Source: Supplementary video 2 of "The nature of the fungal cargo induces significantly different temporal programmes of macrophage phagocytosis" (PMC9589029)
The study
The authors use live-cell spinning-disk microscopy to compare how one type of primary mouse macrophage (thioglycollate-elicited peritoneal macrophages from C57BL/6 mice) interacts with different fungal species, under matched conditions.

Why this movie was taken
It is one of six representative movies of fungus-macrophage interactions. The file caption does not name the fungus; it is most likely live, wild-type Candida albicans (SC5314), added as yeast cells at one fungal cell per macrophage, but this is inferred. Three panels show the same field: left, LysoTracker Red (orange/yellow), which marks acidic compartments; middle, transmitted light; right, the overlay. Single-plane images; imaging starts about 30 min after fungi and macrophages are combined. The methods give one image every 2 min, but use the printed clock (h:min:s), which runs from 0 to about 2 h 59 min. A scale bar is shown; its length is not stated.

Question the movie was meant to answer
What do the macrophages and the fungal cells each do over time, and where is LysoTracker signal seen relative to the fungal cells?

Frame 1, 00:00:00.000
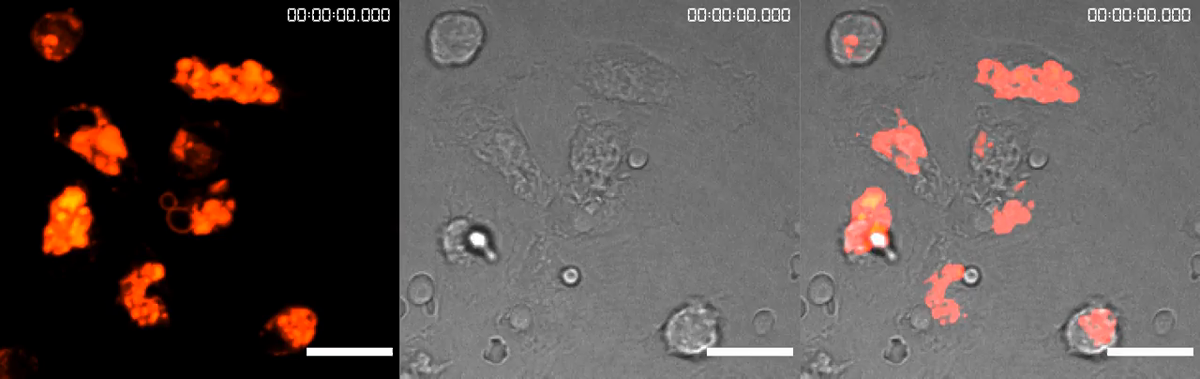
Thioglycollate-elicited peritoneal macrophages are meeting a fungus, most likely *Candida albicans* yeast. From other work, macrophages recognise fungal wall sugars such as β-glucan and mannan, wrap the cell in a phagosome, then acidify it with V-ATPase proton pumps while lysosomes fuse and deliver hydrolases. *C. albicans* can counter by switching to hyphae, which stretch and may rupture the phagosome. LysoTracker accumulates in acidic lumens, so it reports acidity rather than killing. The experiment asks whether acidified compartments contain the fungus, and which side prevails.

About 30 minutes into contact, the macrophages range from spread to rounded. Most hold packed LysoTracker-bright clusters, probably the abundant lysosomes of elicited cells, although one central cell labels weakly. Uptake seems to have begun: in the macrophage just below that cell, two touching thin rings, one larger than the other, enclose dark interiors. They fit close acidic phagosomes around either a mother yeast and bud or two separate yeasts. The rim is much dimmer than the lysosomes, perhaps because the dye has only a narrow space around the yeast, or because acidification or fusion is incomplete. Dye bound to fungal wall is less likely, since small round bodies outside the macrophages lack such rings. Germination has started too: a refractile cell against the left macrophage and a free cell at lower left already carry short tubes.

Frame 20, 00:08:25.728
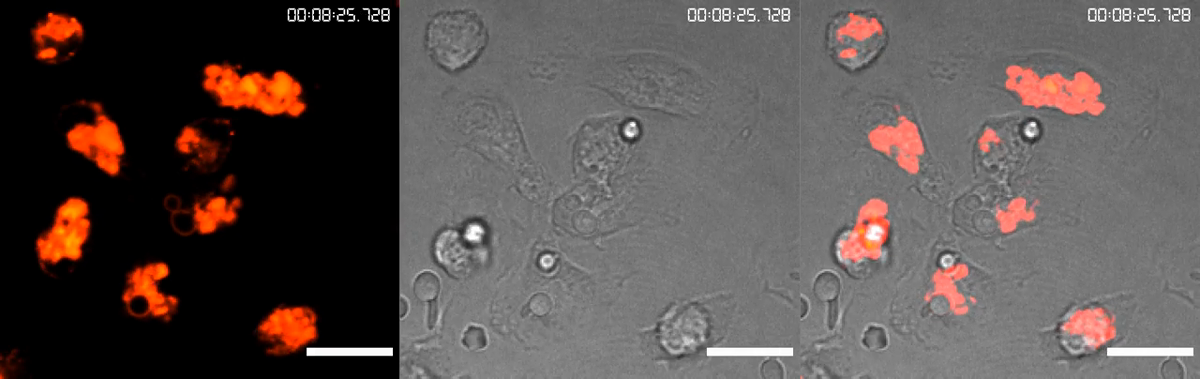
A second macrophage, at the lower centre, now appears to hold a fungal cell in an acidic phagosome. By about 2 minutes, a LysoTracker rim surrounds a dark lumen at the edge of its lysosome cluster, matching a yeast in transmitted light, and it persists. Either the phagosome acidified quickly or it entered the focal plane; its engulfment was not seen. A second, refractile yeast rests on this macrophage and moves toward its middle, still without a rim. The paired rings in the neighbouring macrophage stay thin and dim, so surrounding lysosomes have not visibly filled those phagosomes.

The germinated cell on the left macrophage turns on its host, its tube pointing first one way, then another, so it is bound but not held fast. The free germinated cell at lower left shows a longer tube by about 4 minutes, through growth, tilting into view, or both.

Another yeast touches the central macrophage's edge, where only tiny acidic puncta appear. With no complete rim, it is probably bound rather than in a mature phagosome.

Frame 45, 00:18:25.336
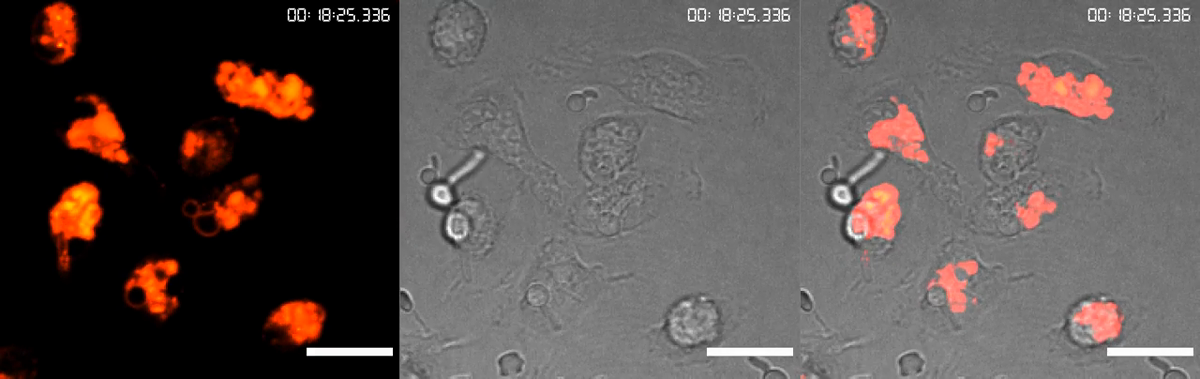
The left macrophage has captured the germinated fungal cell that lay free beside it. Between about 10 and 12 minutes it shifts onto that cell, and by about 14 minutes LysoTracker borders a dark round lumen and continues as a narrow sleeve along the germ tube. Actin probably drove the membrane around yeast body and filament, followed quickly by proton pumping and lysosome fusion, although the single plane cannot show when the phagosome sealed. The macrophage then pulls back with its cargo; the sleeve remains, while the yeast body probably rises out of plane and turns refractile.

The lower-centre macrophage has probably ingested its second yeast: the cell on its surface loses its glare by about 10 minutes, and a dark lumen appears within the lysosome cluster by about 14. Its first yeast meanwhile pushes out a germ tube while keeping its LysoTracker rim, so acidity has not blocked germination.

Contact does not guarantee uptake. A second germinated cell stays attached to the left macrophage, its tube swinging without an acidic sheath. The yeast at the central macrophage's edge comes away by about 16 minutes, now with a small outgrowth. The paired rings remain thin and intact.

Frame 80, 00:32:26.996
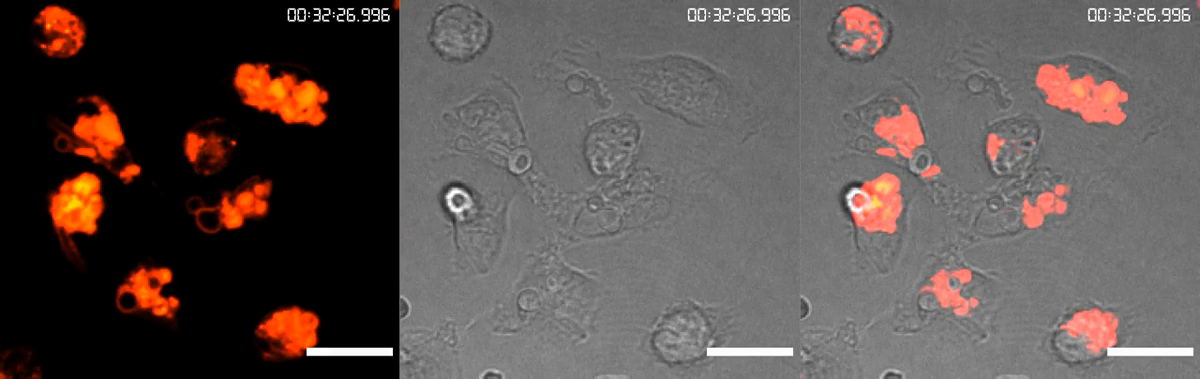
A second germinated fungal cell has now been taken up, by the neighbouring macrophage rather than the one it had clung to. Its tube swings toward that neighbour at about 20 minutes; by 22 minutes the yeast body sits at the neighbour's lower edge and has lost its refractile glare. By 24 minutes LysoTracker borders a dark lumen there, and a paired sleeve runs along the germ tube. The small ring beside the sleeve, visible from 22 minutes, encloses another fungal cell, which had lain free at this macrophage's margin, so the cell has ingested two fungi. Again, contact to acidic compartment takes only minutes, though sealing itself is not visible.

The macrophage then elongates, with bright lysosomes on either side of the larger yeast but only faint signal around it, so acidification may be uneven or the rim partly out of plane.

In the lower-centre macrophage, the rimmed yeast keeps growing: its germ tube nearly doubles in length between about 16 and 32 minutes, so the acidic phagosome has not stopped filamentation.

The refractile cell left on the left macrophage is probably the yeast body of the sleeved fungus, lying above the focal plane. The sleeve and the paired rings persist.

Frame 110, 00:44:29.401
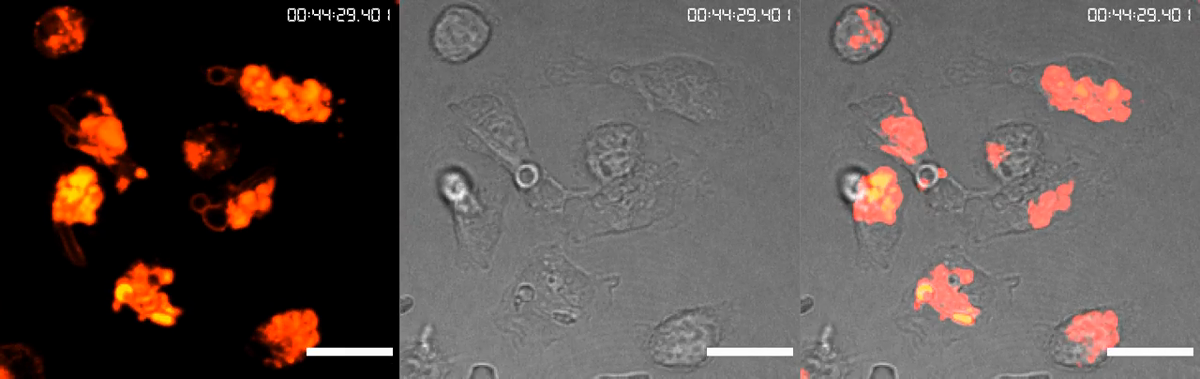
The lower-centre macrophage has probably killed its germinated yeast. At about 36 minutes the rim breaks up and the fungal body distorts; by 38 minutes LysoTracker enters the formerly dark interior and soon outshines the surrounding lysosomes. The germ tube, about three yeast diameters long, collapses to a thin strand ending in a dark, granular, dye-bright remnant. In other *C. albicans* work, dye entry together with growth arrest and changed refractivity marks loss of viability [PMC11482207]. No independent death reporter is present here, so this remains a strong inference. The second yeast beside it keeps a dark lumen.

A third macrophage, at the upper right, has taken up a germinated fungal cell, probably the one that left the central macrophage earlier. It reaches the cell at about 34 minutes, and by about 36 minutes a thin LysoTracker rim surrounds the yeast body next to its lysosome cluster. The rim persists, again placing acidification within a few minutes of contact.

Elsewhere the paired rings and the sleeves persist around dark interiors, so acidity alone has not visibly dismantled these fungi.

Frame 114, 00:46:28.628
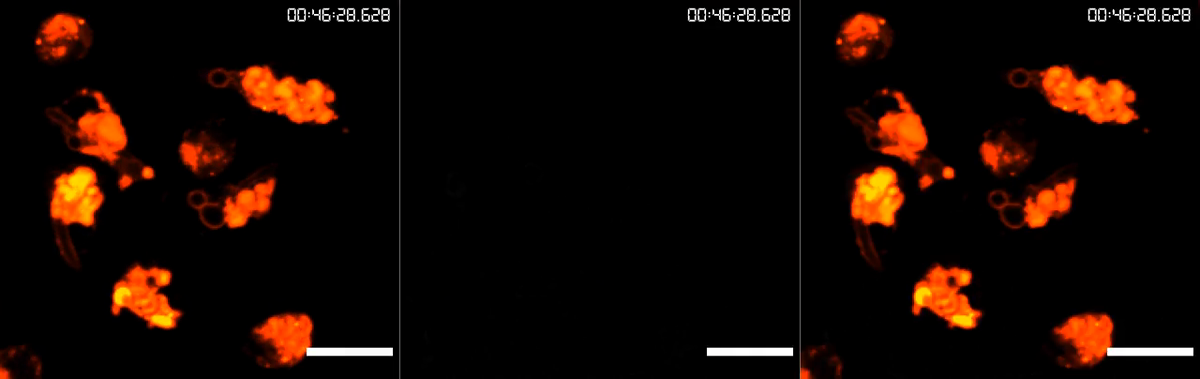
The macrophages keep their fungal phagosomes acidic over these two minutes, with no clear new uptake, escape or loss of a compartment. The thin LysoTracker rim around the yeast in the upper-right macrophage has lasted about ten minutes since it formed. The paired rings and both germ-tube sleeves also keep their shape. Holding dye this way needs a largely closed membrane and continued V-ATPase pumping to offset proton leak, so these phagosomes probably remain sealed, although small, quickly repaired leaks would be missed.

In the elongated macrophage, the yeast's position is still outlined only by a faint haze between two bright lysosomes. Those lysosomes have not visibly emptied into it, so weak acidification or an out-of-plane rim both remain possible. The central macrophage shows more scattered puncta, probably moving endolysosomes or a slight focus change.

Transmitted light is blank here, so hyphal growth and surface-bound or free fungi cannot be judged.

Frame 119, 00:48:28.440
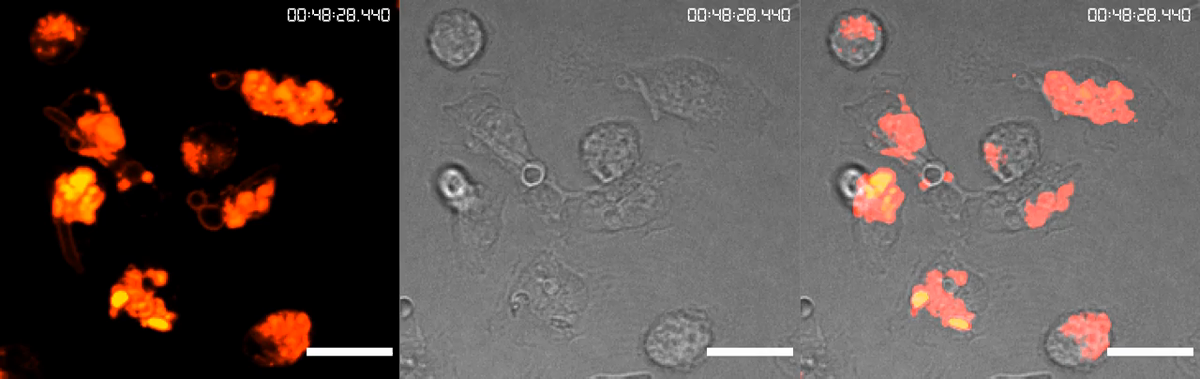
The elongated macrophage now shows a more complete acidic boundary around its yeast. What was a faint haze is now a thin LysoTracker rim around a dark lumen, coinciding with a sharply outlined round cell in transmitted light. This favours a phagosome whose rim was partly out of plane or only weakly acidified, though two minutes cannot separate better focus from continued proton pumping. The two bright lysosomes still sit against it as distinct bodies, so they have not visibly fused completely. A thin process appears to link this site to the macrophage holding the paired rings, probably membrane contact rather than cargo transfer.

In the lower-centre macrophage, dye now fills the whole yeast body as a solid disc, brighter than the lysosomes, and transmitted light shows a shrunken, altered cell in its place. This supports a permeable, probably dead fungus rather than a simple fluid vacuole.

With transmitted light restored, the upper-right macrophage's fungus shows a distinct rod beside its rimmed yeast, its germ tube. The left macrophage's refractile yeast body is still there above the plane, while its sleeved filament persists.

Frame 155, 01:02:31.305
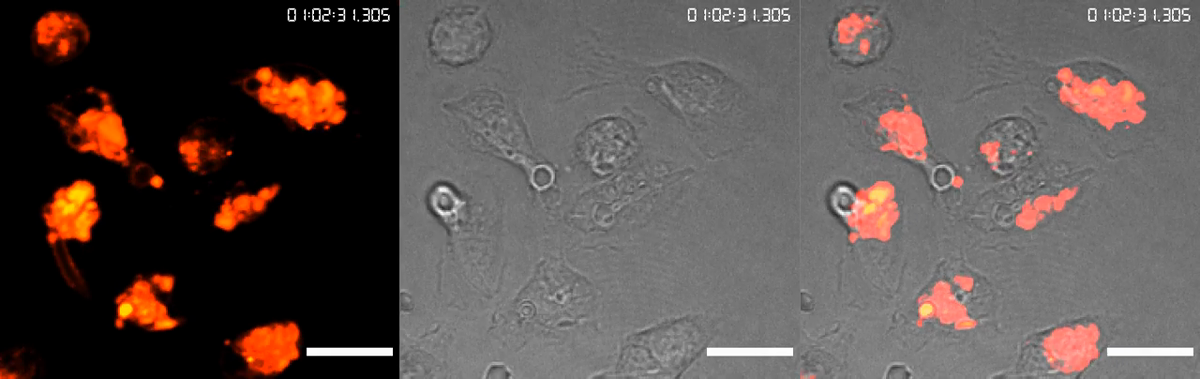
The macrophage with the paired rings keeps its large acidic rim through 1:00:32, but the rim is missing at 1:02:31, together with the thin lines along that cell. In the same frame the yeast and a walled tube become distinct in transmitted light along the path of those lines, so the lines had lined a hypha. This joint change fits a shift of the optical plane. A leak is also possible, because growing hyphae can tear the phagosome, sometimes transiently [PMC6134096], and one frame cannot decide. Bright neighbouring lysosomes argue against general acid loss, and other rims and the left sleeve persist.

In the elongated macrophage, one flanking lysosome disappears by about 56 minutes while the yeast's rim persists, suggesting movement or fusion. The lower-centre macrophage's dead-looking yeast stays filled with dye.

The rounded lower-right macrophage spreads between 1:00:32 and 1:02:31, after a filament had lain along its lower margin for several minutes. Contact may have triggered this, although uptake is not yet resolved. The left macrophage's sleeve has lengthened, so its hypha is probably growing inside the acidic compartment.

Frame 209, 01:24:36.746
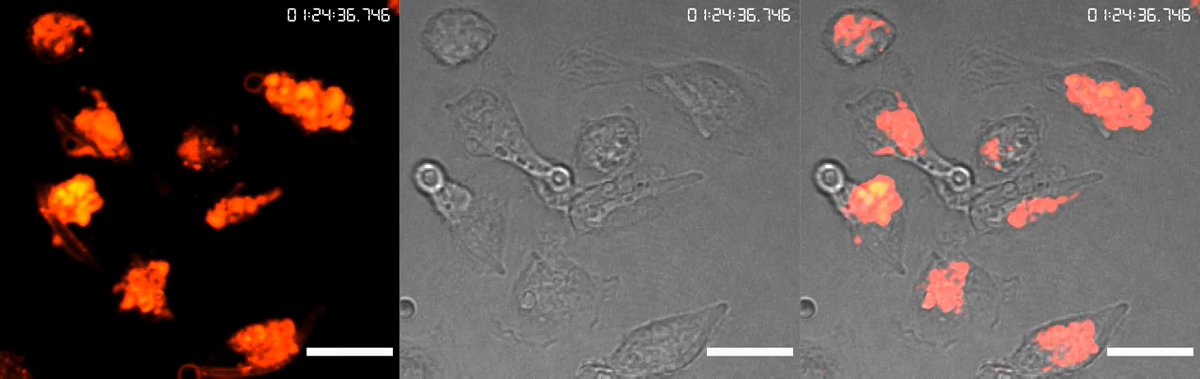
The macrophage with the paired rings has not lost acidity: both rings and the filament lines are back by 1:04:30. Afterwards the large ring comes and goes, and is absent from 1:18:35, while the small ring stays sharp through 1:22:37 with its own short tube in a sleeve. The small ring therefore holds a separate germinated fungus rather than a bud. The two lie at different heights, and their independent appearances fit focal shifts better than rupture. In the elongated macrophage, the yeast's rim fades from about 1:18 as that yeast turns more refractile, which again suggests focus.

The lower-right macrophage has ingested a fungal cell. By 1:10:31 a curved hypha lies along one side within a LysoTracker sheath, and by 1:12:32 a ring surrounds its yeast end. The cell becomes spindle-shaped, perhaps stretched over the hypha.

In the upper-right macrophage, the straight hypha is longer while the yeast's rim persists, so acidification has not stopped filamentation. The lower-centre macrophage's dye-filled yeast fades to cluster level by about 1:20:36, leaving an oval remnant in transmitted light. On the left macrophage, a segmented filament links the refractile yeast to the cell interior, supporting one fungus.

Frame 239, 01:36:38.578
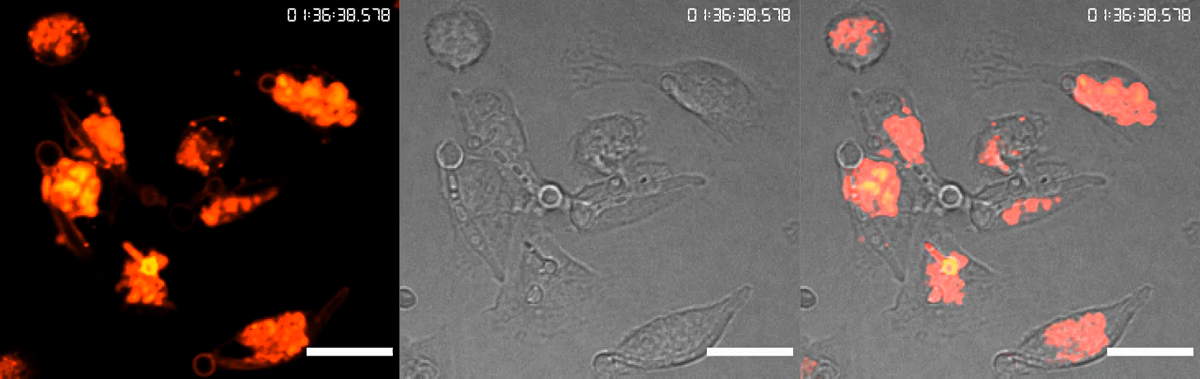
The lower-centre macrophage's second fungus now fills with LysoTracker. From 1:28:38 a brilliant rim surrounds its yeast body and the germ tube beside it lights up as a solid rod; the less bright centre then shrinks. In transmitted light the tube has turned dark and beaded since about 1:24. This resembles the change in the first fungus, whose oval remnant remains nearby, and again suggests loss of fungal integrity, although death is not directly reported.

The left macrophage's fungus can now be seen whole. A thin rim appears around its yeast body by 1:32:38 as the yeast loses its glare, and a beaded filament runs from it into the sheath. The yeast has probably come down into the focal plane inside the phagosome it already shared with its hypha, rather than being newly enclosed.

In the lower-right macrophage, the ring and a clearer sheath reaching the opposite tip confirm an ingested hypha. In the elongated macrophage, the small ring and sleeve persist throughout, while the yeast at its far end regains a small rim at 1:36:38. The paired-ring macrophage's small ring returns at 1:28:38 and the large one faintly at 1:36:38, favouring focal shifts over rupture.

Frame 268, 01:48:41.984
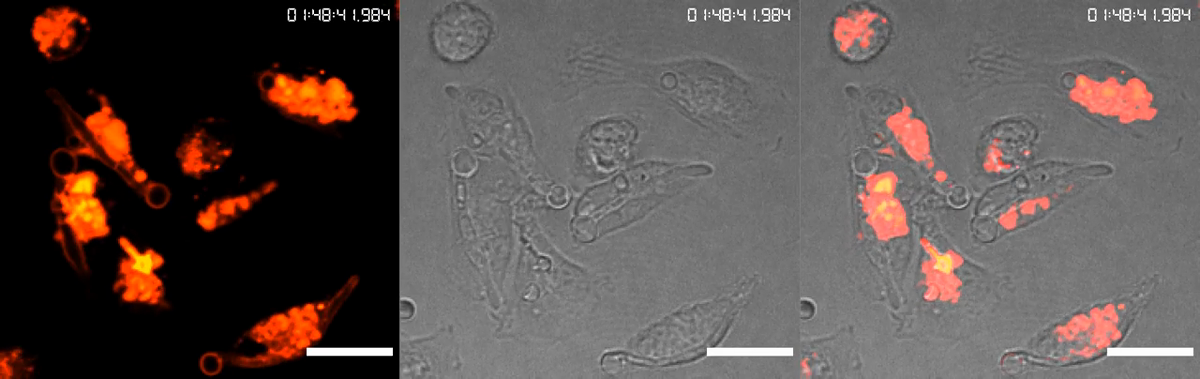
The elongated macrophage now shows an acidic phagosome that runs continuously around a hypha and out to its yeast body. The refractile yeast at its junction with the paired-ring macrophage gains a sharp LysoTracker rim between about 1:38:39 and 1:44:42, joined to a double-lined sheath that crosses the whole cell. The yeast loses its glare meanwhile, so movement into focus explains at least part of the gain. A bright lysosome rests against the rim, then shifts toward the sheath, staying distinct: docking or brief exchange is possible, but complete fusion is not seen.

In the lower-centre macrophage, dye saturates the second fungus, yeast body and rod alike, by about 1:42:42. The rod does not lengthen, as expected if this fungus has died.

In the lower-right macrophage, a stiff rod stands out at 1:42:42 where the sheath ran, confirming the hypha. The paired-ring macrophage's faint rings vanish after 1:42:42, but its hypha keeps extending and its tip now projects beyond the cell body in transmitted light. The rings' flickering therefore does not establish rupture, and the fungus inside is still growing.

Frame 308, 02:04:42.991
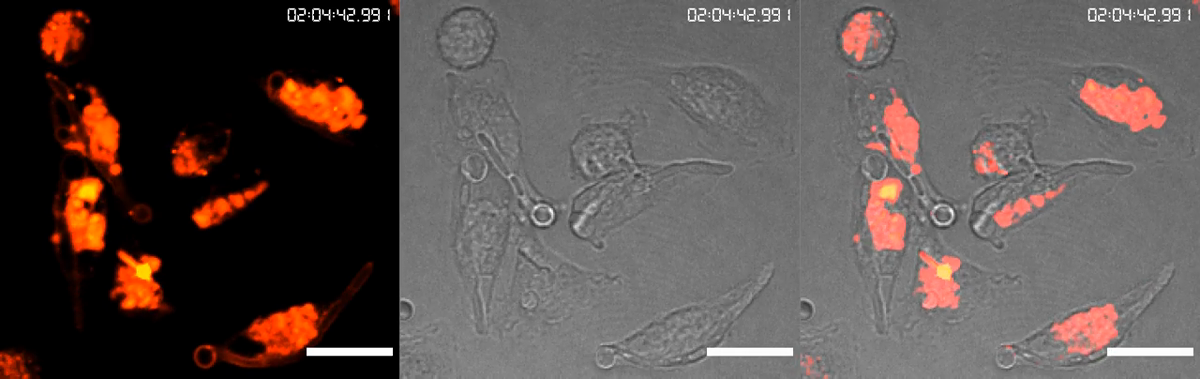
Hyphae inside acidic phagosomes are now easier to trace, and the macrophages stretch along them. In the elongated macrophage, a walled filament runs clearly from the junction yeast into the cell body. That yeast's LysoTracker rim fades from about 1:52, is absent at 2:00:42 and returns faint and smaller by 2:02:42. Because the yeast becomes strongly refractile meanwhile, the optical plane probably cuts its edge, so I do not read this as rupture.

The left macrophage's sheath now reaches its lower tip, where a rod-like structure appears in transmitted light. The distance from its yeast to that tip has grown, so the hypha probably lengthened with membrane added around it.

The paired-ring macrophage draws out a longer, thinner process over its hypha, while its rings come and go and are absent at the end. From about 1:56 a second blunt tip also projects from its other end, so its fungi are extending in more than one direction.

The lower-centre macrophage keeps its dye-filled rod without visible lengthening, while fungi with dark interiors go on growing. The upper-right macrophage shifts and withdraws its fringe, still carrying its rimmed yeast.

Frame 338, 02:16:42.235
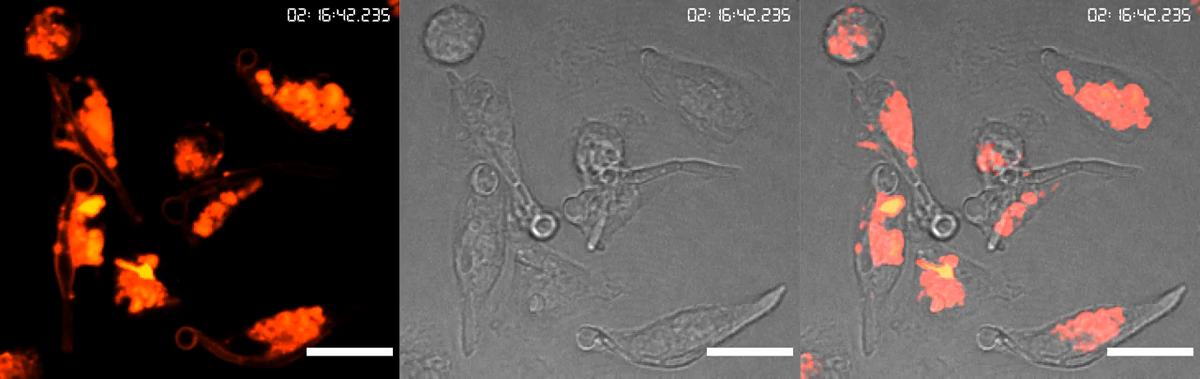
The paired-ring macrophage still holds its fungus in an acidic phagosome: the larger yeast's LysoTracker rim, absent at 2:04:42, returns faintly by 2:12:42 and is clear by 2:16:42. Paired lines then run from it along the whole long process to the hyphal tip. The hypha therefore fills that process, and even its outer part is enclosed in a weakly acidic sheath, which weakens rupture again.

This macrophage's smaller yeast shows its ring once more at 2:08:42. By 2:14:42 it stands out in transmitted light beside the central macrophage, with its hypha as a stiff rod crossing the cell. Neither has a clear acidic outline at 2:16:42, so this fungus may be out of plane, or its phagosome may have lost acid.

The left macrophage's yeast rim returns by 2:08:42 and stays, with its sheath reaching the lower tip. The junction yeast loses its rim, but its hyphal sheath persists, dimming outward as if tilting out of plane.

In the upper-right macrophage, the rimmed yeast separates from the lysosome cluster, probably as the cell stretches or the hypha pushes. The lower-right macrophage's sheath is curved, so the cell may be bending its hypha. The lower-centre rod pivots without visible lengthening.

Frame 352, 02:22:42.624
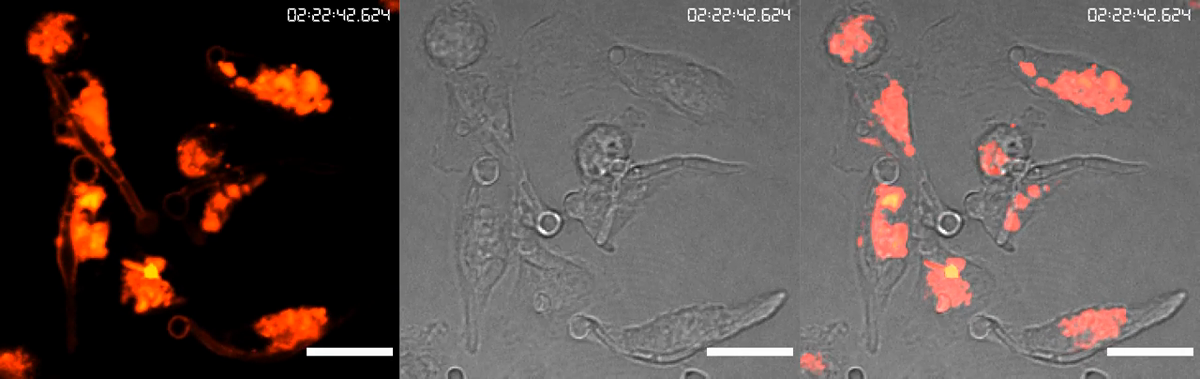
The macrophages still hold their fungi in acidic phagosomes. The paired-ring macrophage's larger yeast rim and hyphal lines vanish at 2:18:42, return by 2:20:43 and again reach the hyphal tip at 2:22:42. The upper-right macrophage's yeast rim disappears and returns over the same minutes. Meanwhile, the elongated macrophage's sheath persists and sharpens out to the junction yeast. Transient tears followed by repair are known in hypha-containing phagosomes [PMC6134096], but simultaneous gaps in separate cells fit a shifting optical plane better.

At the refractile junction yeast, LysoTracker now forms a dim filled disc rather than a ring. The plane probably grazes the phagosome's cap; the signal is far weaker than in the dye-filled lower-centre fungi.

Faint signal also marks the lower end of the paired-ring macrophage, where the stiff rod and a second blunt tip meet, so at least one of them is partly inside an acidic compartment.

The lower-centre macrophage's fungus stays dye-filled, its yeast body now brighter than its rod, and the oval remnant of the first fungus lies at the cell's lower edge. The hypha in the long process lengthens little over these six minutes.

